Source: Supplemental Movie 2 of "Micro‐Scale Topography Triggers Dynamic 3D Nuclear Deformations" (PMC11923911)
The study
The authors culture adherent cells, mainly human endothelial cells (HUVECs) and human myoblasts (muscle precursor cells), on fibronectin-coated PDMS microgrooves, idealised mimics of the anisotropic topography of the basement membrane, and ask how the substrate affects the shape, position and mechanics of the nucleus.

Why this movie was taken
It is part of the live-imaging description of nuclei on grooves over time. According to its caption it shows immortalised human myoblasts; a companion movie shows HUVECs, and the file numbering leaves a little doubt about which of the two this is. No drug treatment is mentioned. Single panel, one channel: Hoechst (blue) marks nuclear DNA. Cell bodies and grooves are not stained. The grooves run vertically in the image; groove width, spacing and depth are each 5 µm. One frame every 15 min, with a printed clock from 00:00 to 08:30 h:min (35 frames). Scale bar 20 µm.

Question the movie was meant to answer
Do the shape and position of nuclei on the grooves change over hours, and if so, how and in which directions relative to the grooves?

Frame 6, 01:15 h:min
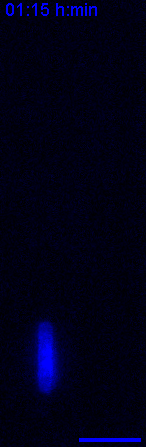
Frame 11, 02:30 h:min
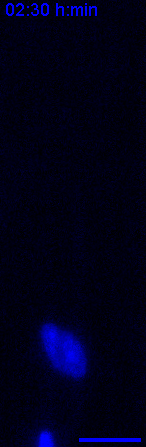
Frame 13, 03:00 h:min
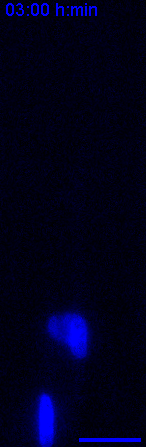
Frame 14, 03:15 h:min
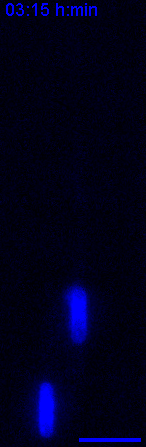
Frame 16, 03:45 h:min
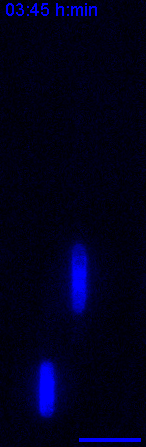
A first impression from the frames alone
The nucleus changes groove rear-first, and its leading tip is the last part to leave. Seen: the side haze and then the bulge appear on the trailing half while the leading end stays channel-wide in the old groove (frames 5-10). At frames 11-13 the former rear lies in the new groove, and the front-side lobe is the last part left over the ridge and old groove. The remnant at frame 14 is a shoulder at the leading end. The background does not predict this order. Inference: a leading process that pulled simply on the front of the nucleus should bring the front across first. Rear-first exit fits force applied at the rear or flank, such as rear actomyosin contraction, sideways pulling on the rear, or an obstacle behind, or a front that is better anchored or wedged than the rear. The notes say the cell's process chooses the groove, but do not address why the rear goes first.

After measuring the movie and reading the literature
Some nuclei change grooves back end first
When this muscle-precursor nucleus hops to the next groove its forward tip stalls and its back end swings across first; 4 of 8 crossings in the paper's four movies clearly share this order, but at least one nucleus crosses front-first, so it is not a rule and its cause is untested.

The observation holds for the one crossing in this movie. The nucleus glides up its groove and slows. Its rear third begins to lean toward the right-hand groove at frames 4-5, clearly by frames 8-9, and is 15 px off the front at frame 11, while the front end stays channel-wide in the old groove to frame 10. At frames 11-13 the former rear sits in the new groove and the leading lobe is the last part over the ridge; by frame 14 it is a shoulder at the leading end. The order is the same at four thresholds. The leading tip makes no progress between frames 8 and 12 before the nucleus bursts forward. Drift could not be tested during the stall, because no second nucleus is in view until frame 11.

Does it repeat? Of 8 crossings in four movies, 4 are clearly rear-first: this one, S4, and two S1 nuclei, one of them only partly caged beforehand. A fifth is consistent but its start is missing. One S3 crossing is front-first; another starts at the front and middle and ends with the rear further across; one S1 nucleus reverses and cannot be scored. This does not establish a bias over chance.

Why the rear? Cause is untested. Rear contraction, the first reader's leading idea, has no direct evidence here. The membrane stain in two HUVECs suggests another reading: the end nearest the new side protrusion goes first. S4 fits (lobe and exit both at the rear) and the second S3 crossing fits (both at the front). The first S3 crossing does not fit by measurement: the front share of membrane signal on the exit side is 49-55% before the bulge and 34-50% during it. In two frames of the second S3 crossing the opposite side is equally front-biased. So 2 of 3 support it, weakly, and none is a myoblast. A wedged front tip and chance remain serious rivals.

The first reader's premise, that pulling should bring the front across first, assumes that the process lies ahead of the nucleus. In S4 it lies on the rear flank, so pulling remains compatible with rear-first exit.

The paper prints this crossing in Figure 3B and reports exit toward a protrusion in the adjacent groove, but does not say which end leads and states that exit mechanisms were not addressed. The nearest other paper opened concerns pulling and pushing along channels. What is left as new is the end order, a modest detail. Many crossings with membrane and z-stacks would be needed to settle it.

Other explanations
1) Chance, either end may lead (about 20%). For: 4 clear rear-first against 1 front-first and 1 mixed does not reject equal odds. Against: close likeness of S2 and S4. 2) Front tip anchored or wedged, so the freer end leaves (about 18%). For: front tip channel-wide to f10 and not advancing f8-12. Against: in the S3 first crossing the rear tip is the held end. Compatible with the best explanation as a partner. 3) Rear actomyosin squeezing or rear retraction (about 12%). For: 4 rear-first crossings, nucleus shortens from 77 to 52 px. Against: front-first crossing in S3; no live actin or myosin here, so untested. 4) Obstacle or neighbour (about 7%). For: a second nucleus enters behind in the same groove at f11, and its unseen process could arrive earlier; in S1 a large bright round object lies near the right edge during the right-hand nucleus's crossing. Against: the lean starts before the follower is in view, and it enters about 47 px below. 5) Projection artefact, front lifted before the rear bulged (about 3%): needs z-stacks, which do not exist here; front width and front-third brightness (120-129) are steady in f1-10.

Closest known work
Nearest: PMC11923911 (opened; source). Same: this very event, and exit toward a side protrusion. Left as new: which end of the nucleus leads, the stalled front tip, and a possible dependence on where the protrusion lies along the nucleus. PMC11338266 (opened, passages): nuclei in 3D channels pulled from the front and, when tight, pushed from the rear; same force question, but motion along a channel, not sideways between grooves. PMC6527386 (opened in part): review of nuclear motion and LINC-mediated forces; no groove switching in the part read. PMC7374753 (opened; search for nucleus returned nothing): perpendicular lateral protrusions on fibres. PMC2995739 and PMC10709656 (abstract openings only): contact guidance on grooves. Work on locally induced protrusions drawing the nucleus sideways is recalled from memory and was not found by the searches.

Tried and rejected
Threshold artefact: rejected, order unchanged at four thresholds. A universal rear-first rule: rejected by S3. Drift: low step correlation for nuclei 1 and 2 and S1 nuclei moving in opposite directions, but not testable during the crossing in Movie 2. Nearest-neighbour tracks for S1 in a check jumped between nuclei ('B' after f4, 'A/C' after f7); those rows were discarded and S1 scores rest on checks. The S1 downward nucleus was only partly caged before its crossing (middle width 25-31 px at f5-7), so it is a weaker case. Centroid offset of the protrusion in a check was dominated by the cell's long ends, so only the fraction beside the nucleus was used; this choice was made after seeing the output. Tests needed but not possible here: z-stacks, live myosin/actin, ablation, membrane-stained myoblasts, many crossings.

